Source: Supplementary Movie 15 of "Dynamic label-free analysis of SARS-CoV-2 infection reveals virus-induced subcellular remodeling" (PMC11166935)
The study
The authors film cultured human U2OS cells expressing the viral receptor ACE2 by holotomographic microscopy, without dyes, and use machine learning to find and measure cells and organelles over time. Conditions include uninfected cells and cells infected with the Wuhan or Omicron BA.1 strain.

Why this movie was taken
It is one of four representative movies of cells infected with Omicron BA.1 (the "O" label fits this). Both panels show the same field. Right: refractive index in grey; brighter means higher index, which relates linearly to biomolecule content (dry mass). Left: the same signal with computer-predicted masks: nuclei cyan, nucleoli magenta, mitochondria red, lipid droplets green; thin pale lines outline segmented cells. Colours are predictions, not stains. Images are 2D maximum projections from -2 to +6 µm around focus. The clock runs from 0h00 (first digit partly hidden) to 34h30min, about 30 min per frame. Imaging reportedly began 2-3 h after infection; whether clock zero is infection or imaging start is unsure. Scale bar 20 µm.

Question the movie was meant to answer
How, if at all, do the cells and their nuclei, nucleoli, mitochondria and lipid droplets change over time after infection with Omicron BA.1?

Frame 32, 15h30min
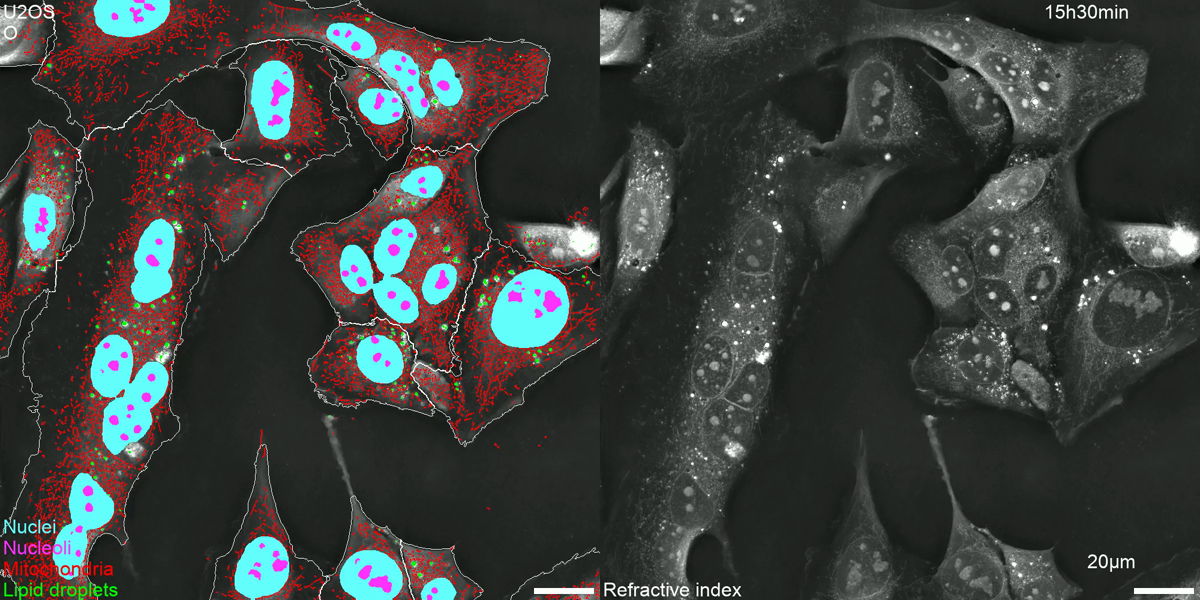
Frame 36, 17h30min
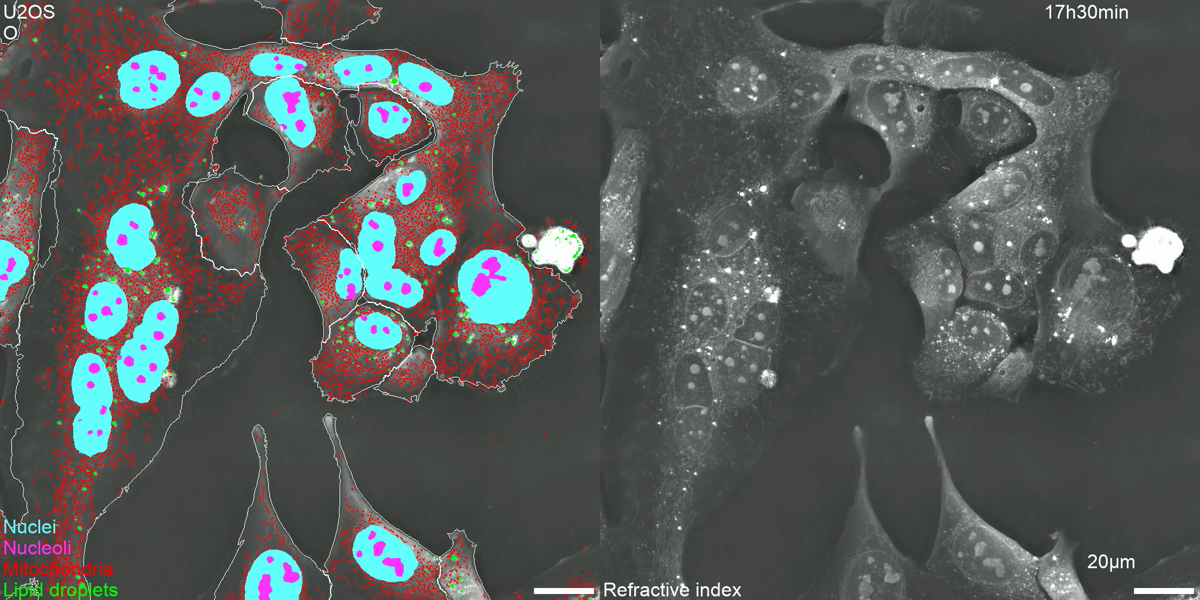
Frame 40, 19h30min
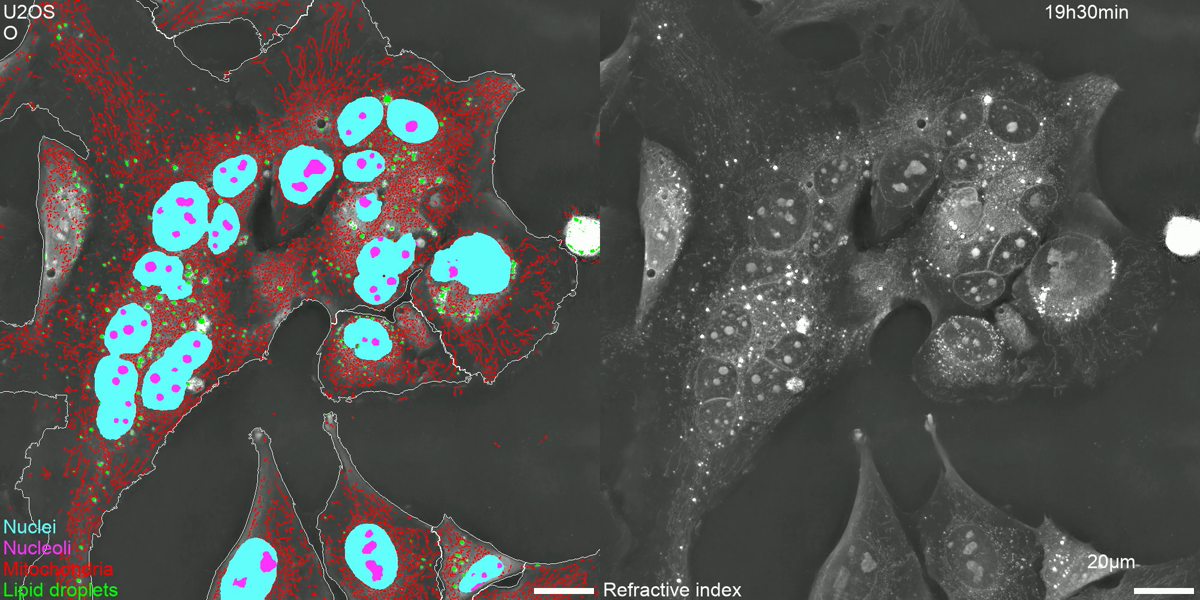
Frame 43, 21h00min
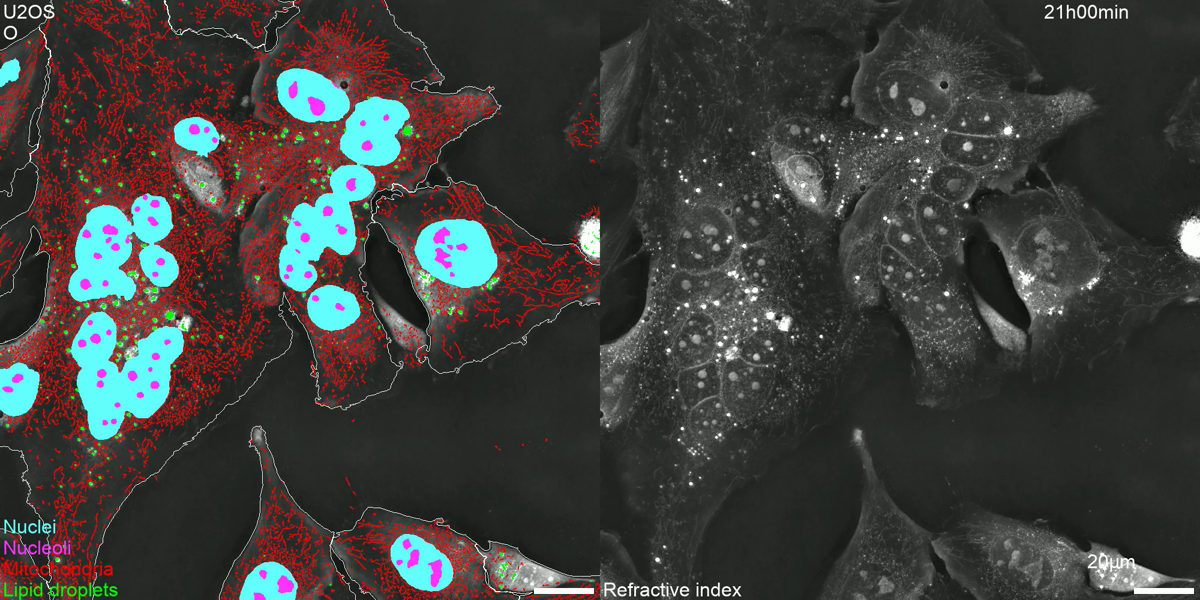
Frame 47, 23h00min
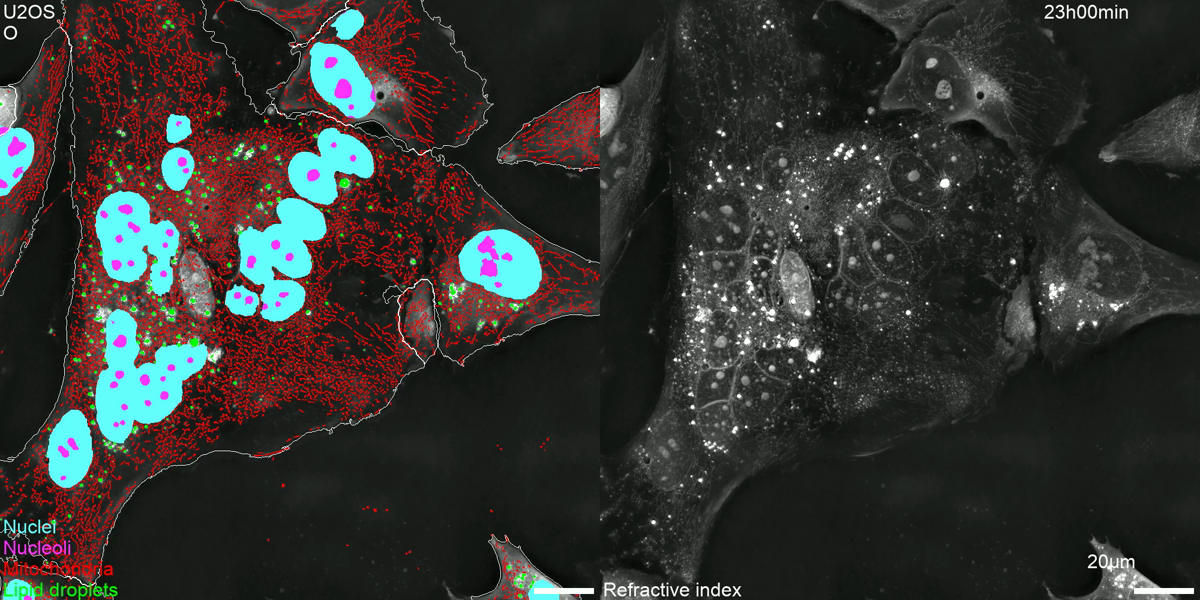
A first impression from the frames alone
Nucleolar shape may distinguish a merely overlapping cell from a fused one before its border does. Seen: from about 17h00 to 22h30 the predicted outline includes this cell in the syncytium, yet its nucleus keeps large, irregular nucleoli while adjacent syncytial nuclei mostly show small round ones. It then regains a border, leaves, and what is probably the same cell rounds at 30h00 and gives two daughters. Inference: it never shared cytoplasm, and nucleolar compaction may be a per-nucleus readout of true fusion or of exposure to viral or stress factors. It is an internal control within the same field.

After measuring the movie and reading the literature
Nucleolar shape does not reveal cell fusion
One cell lying over a virus-induced giant cell kept large nucleoli and later divided, so it had almost certainly not fused, but nucleolar shape is a poor test of fusion because in two movies of cells fused without virus the nucleoli of joined nuclei stay mostly irregular.

The decisive tests cannot be run on these movies: there is no dye mixing to prove fusion and no stain for infection. A substitute test for infection was weak. Among isolated BA.1 nuclei, droplet load tracked nucleolar solidity in one movie of two, and in neither after matching nucleolar size.

What is seen is one event. A cell marked by its nucleus and a nearby vacuole is absorbed into the syncytium's outline from about 17h30 and regains a border at about 22h00. It leaves, rounds at 30h00 and gives two cells, so stable fusion is very unlikely. In 11 of 11 frames its largest nucleolus was bigger than that of every comparison nucleus.

The shape claim fails. The cell's nucleoli became smooth ovals by about 21h00-22h30 without fusion, and at 21h00-22h00 most comparison nuclei were less solid than its own. In the same field, one giant nucleus stayed irregular for about 11 h inside the common outline, and one separately outlined cell already had small compact nucleoli.

Fusion without virus gives the strongest test. Irregular nucleoli were found in 6 of 11, 4 of 7 and 3 of 7 clustered nuclei in three frames of one Syncytin-1 movie, and in 12 of 16, 7 of 12 and 10 of 15 in three frames of a second. This BA.1 movie gave 0 of 10, 0 of 13, 0 of 8 and 0 of 4. The second BA.1 movie was intermediate: 2 of 4, then 0 of 5 and 0 of 7, and its size-matched median (0.882) is close to that of the first Syncytin-1 movie (0.868). Clustering is only a proxy for fusion, and frames re-sample the same nuclei. In a third BA.1 movie one nucleus rounded about 2-5 h after joining, so shape lagged border loss.

Fusion alone is therefore not enough to round nucleoli. Infection is the likelier cause, but nucleolar size, cell cycle and differences between experiments contribute or remain possible, and mechanism is untested. The overlapping cell's low droplet load, set against the paper's droplet test (25 of 25 and 21 of 21 cells), suggests it was uninfected or early in infection; this is inference.

The source paper already says nucleoli become denser and rounder on infection and are unaltered in Syncytin-1 syncytia (Figs. 1 and 3). It plots size ratio only, and its late Omicron rise is opposite to the low ratios of clustered nuclei here. What is left is small: one visible outline error, against a segmentation presented as precise, and a one-nucleus lag.

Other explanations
1. Fusion itself rounds nucleoli (first reader's main reading). Against: 2 of 2 Syncytin-1 movies, giant nucleus, U compact while separately outlined. For: BA.1 clustered nuclei are nearly all round. About 5%.
2. Delayed response of each nucleus to viral factors shared in an infected syncytium (first reader's alternative). For: 1 nucleus in movie 16 with a 2-5 h lag. Against: giant nucleus still not round after about 11 h. A version of the best explanation; about 45% as a component.
3. T fused transiently and separated. Against: it left with its own nucleus and vacuole and divided into two cells. A brief pore cannot be excluded without a dye. About 5%.
4. Size, cell cycle or nuclear stretching sets shape. For: solidity falls with nucleolar size in all four movies tested; T's nucleus grew from about 2,300 to 3,700 px and it then divided. Explains part of the isolated-cell difference and perhaps T's rounding (about 50% for T), but not the size-matched gap between this movie and movie 18.
5. Mask artefact. Mask failures exist (giant nucleus f39-41 and f48-51; T f50-52), but the shapes are visible in raw images. About 5%.
6. Difference between experiments (transfection, strain, field) and not infection. Not excluded; few fields per condition. About 15%.

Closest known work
Nearest, and the only paper opened: PMC11166935 (source). Same: rounder nucleoli on infection, unaltered in Syncytin-1 syncytia. Left over as new: one documented outline error, and a lag seen in one nucleus.
Search hits only, not opened: PMC9385865 (ribosome-synthesis inhibitor makes nucleoli compact and spherical), PMC10723795 (drug-induced nucleolar stress score), PMC13144362 (Ki-67 depletion rounds nucleoli), PMC8530504 (micronuclei in SARS-CoV-2 syncytia). They show that rounding has causes other than infection, or other nuclear changes in syncytia.
Nine searches showed no paper using nucleolar shape to tell fused from overlapping cells; open-licence titles and abstracts only.

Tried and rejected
Counting nuclei per outlined cell leaked at outline gaps (its values in a check not used); replaced by a nearest-neighbour proxy. Automatic tracking of T jumped after f42; redone with hand anchors checked on raw crops. Solidity as a T-versus-syncytium classifier failed from f39 on. Droplet load as a single-cell predictor of shape was weak and lost significance after size matching. Movie 16 is more magnified, so its pixel areas were not compared. A folder 'other16', not opened by me and of unknown condition, was measured by accident in a check and is not used.

